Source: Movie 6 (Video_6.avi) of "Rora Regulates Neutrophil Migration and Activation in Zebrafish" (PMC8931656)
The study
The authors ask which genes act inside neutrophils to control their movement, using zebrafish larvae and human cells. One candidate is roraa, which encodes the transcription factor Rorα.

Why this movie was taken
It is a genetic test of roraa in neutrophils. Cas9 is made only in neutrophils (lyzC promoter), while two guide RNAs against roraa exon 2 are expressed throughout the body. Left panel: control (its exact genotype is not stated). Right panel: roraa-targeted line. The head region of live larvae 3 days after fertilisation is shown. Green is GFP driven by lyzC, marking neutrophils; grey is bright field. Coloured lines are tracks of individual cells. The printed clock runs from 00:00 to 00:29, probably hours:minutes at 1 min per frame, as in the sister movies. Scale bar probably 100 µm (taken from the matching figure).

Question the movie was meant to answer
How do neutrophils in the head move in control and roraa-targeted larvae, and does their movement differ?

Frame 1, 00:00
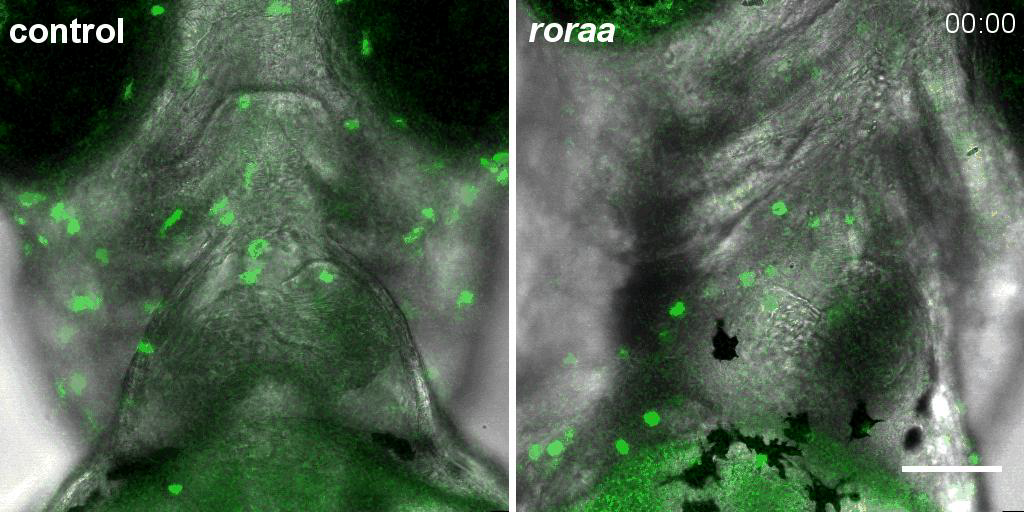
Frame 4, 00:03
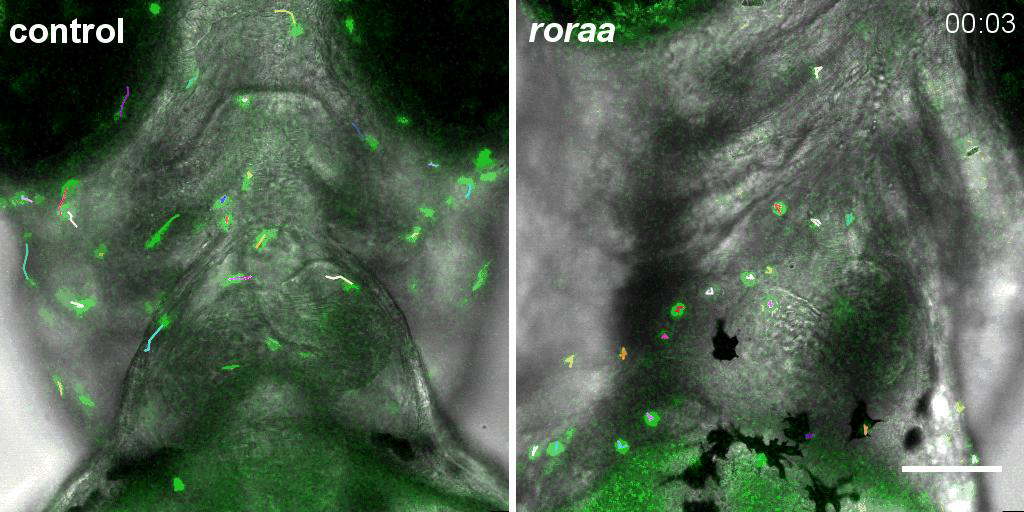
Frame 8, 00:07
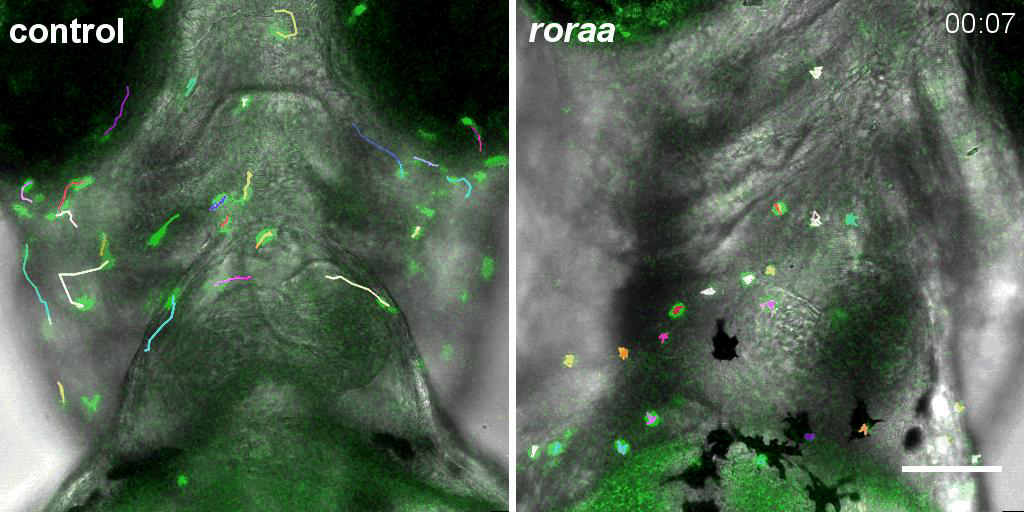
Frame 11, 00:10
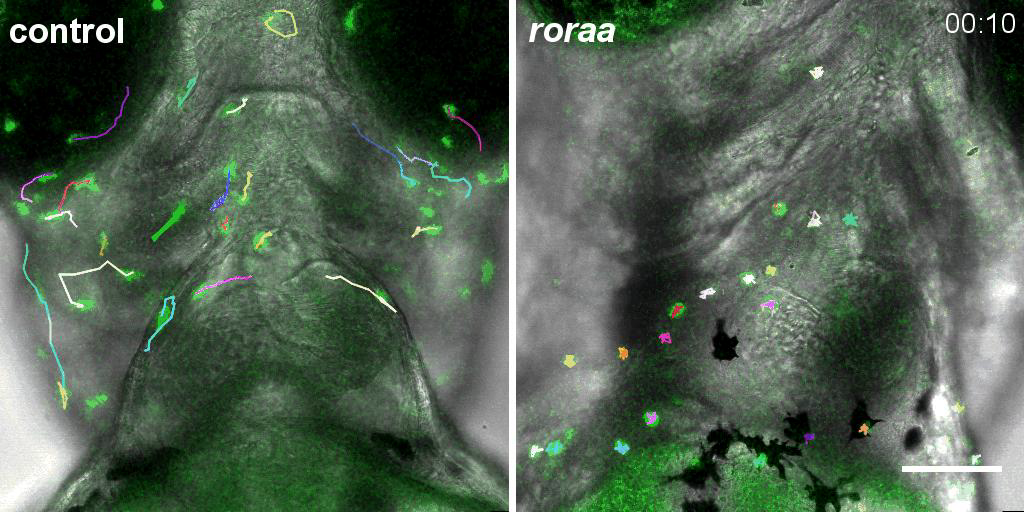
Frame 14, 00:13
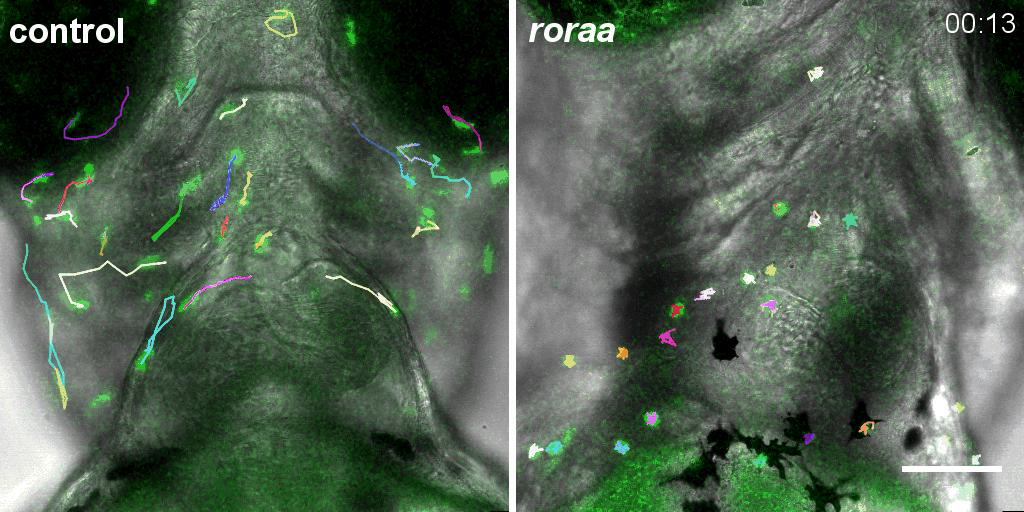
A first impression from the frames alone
Near-uniform arrest with little shape change, although neutrophil editing should be mosaic. Frames: no targeted cell makes a sustained run in 29 min. The brightest cells stay round with almost fixed outlines, and tracks remain in knots about 20 µm wide or less. Knowledge: Cas9 editing in neutrophils usually leaves a mixture of null, partial and wild-type cells, so some movers would be expected. Inference: either editing is unusually efficient, partial loss of Rorα is enough to stop cells, or a whole-larva cause such as health, mounting or anaesthesia acts on every cell. Loss of shape change as well as travel would place the defect at front formation or cortical dynamics rather than guidance.

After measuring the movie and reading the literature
Uniform neutrophil arrest, but weak editing evidence
In the one roraa-targeted larva filmed, no tracked neutrophil travels in half an hour, although the paper's own sequencing shows mostly unaltered gene copies and cannot, as displayed, establish how many neutrophils lost the gene.

What cannot be settled comes first. No cell in this movie has a known genotype, only one roraa-targeted larva was filmed, and neither larval health nor actin can be read from it. The cause of the arrest is therefore open.

The arrest itself is seen. Among 20 track pieces in the targeted larva there is no run; the one apparently long piece is two stationary neighbours merged. Following the green signal over five minutes with the same rule, 0 of 7 targeted objects moved more than 10 µm, against 10 of 12 in control; half of the targeted objects could not be followed. Five of five bright cells ended within 1.4 µm of their start after 29 minutes. The drawn knots exaggerate motion.

Loss of shape change is only partly confirmed. Cells are rounder than in control (71% versus 19% nearly round) and overlap more from frame to frame (0.75 versus 0.48). But one of the five bright cells becomes pear-shaped late, without travelling, and an elongated object sits nearby. A defect in front formation is possible, not shown.

Uniform stalling is not general among the sister movies: it appears with the inhibitor SR3335, while miR-99 and dominant-negative larvae mix travellers and stalled cells.

The paper plots both halves of the puzzle and, in what I read, does not join them. Figure 5M shows every targeted cell slow. Figure 5N shows about 82% and 77% wild-type reads. If those came purely from neutrophils and the guides acted independently, about 40% of cells would be untouched, and 20 hit cells out of 20 would be a roughly 4-in-100,000 event (my calculation). The DNA source is not named. Nine of ten listed variants leave the marked cut position intact and all ten lack only an outer end, which resembles truncated reads. This cuts both ways: real editing may be higher or lower than shown. The image is small and raw reads are needed.

I favour undercounted loss of Rorα (about 40%) only narrowly over a larva-wide cause (about 35%). The heartbeat could not decide, because the grey layer seems to be a still in both panels. The supplementary plot of this line with SR3335 could not be opened.

The nearest opened work, the same group's polg knockout, had 39.5% editing in sorted neutrophils with reduced speed and warned of PCR bias; trim33 is similar. What remains is a caution about this line's evidence, not a new mechanism.

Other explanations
A. Larva-wide cause (health, mounting, anaesthesia), about 35%. For: 0 runs among 20 track pieces; round cells with steps near 0.3 px; orientation and pigment differ from control. Against: 1 cell slowly changes shape; Figure 5M agrees, but its larva number is unstated and it may be this same larva. Not tested: heartbeat is uninformative because the grey layer is probably static in both panels; macrophages are unlabelled.
B. Partial loss (one allele or a dominant product) suffices, about 10%. At face value of 5N, with pure neutrophil DNA and independent guides, about 60% of cells would carry a hit and about 14% would have both alleles hit; 20 of 20 hit has probability about 0.00004 (my calculation). So it needs more editing than 5N reports.
C. Guide, Cas9 or insertion effect independent of roraa, about 12%. Against: the control panel, labelled ctrl sgRNA in Figure 5L, moves. Off-target action of these two guides is untested.
D. Tracking artefact or frozen GFP layer, about 3%. Against: GFP itself was followed with a control that detects motion (10 of 12 versus 0 of 7), and GFP shapes change.

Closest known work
Nearest opened: PMC5897731 (passages), the same group's neutrophil-specific polg knockout: 39.52% editing in sorted 3 dpf neutrophils with reduced speed, and a warning that PCR skews the estimate. Same: partial measured editing with a population-level motility defect. Differs: sorted cells; the passages report reduced speed, not total arrest. PMC8319549 (passages): trim33, 26.65% by one guide in neutrophils, 43.6% truncating mutations with a migration defect; discusses mis-sorting and PCR bias; cites rac2 editing at 35.73% and 17.16% (Wang et al. 2021, not opened). PMC8931656 (opened): plots this arrest and this editing separately. Seen only as search results: PMC7491649 (MFN2). Left as new: for this one line, the numerical clash of 5M with 5N, the end-truncated pattern in 5N, and the measured 0.6-1.4 µm shifts.

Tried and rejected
Heartbeat as viability check: cardiac texture is frozen in control too, so uninformative. Green-channel motion over the heart: no clear answer. Speed from drawn marks: rejected because marks wander much farther than the GFP. Cross-movie track lengths: weak, since segmentation fragments lines and magnifications differ. The count of new GFP objects is not an equal test of the two panels. The 48 px track was checked and is two merged knots.

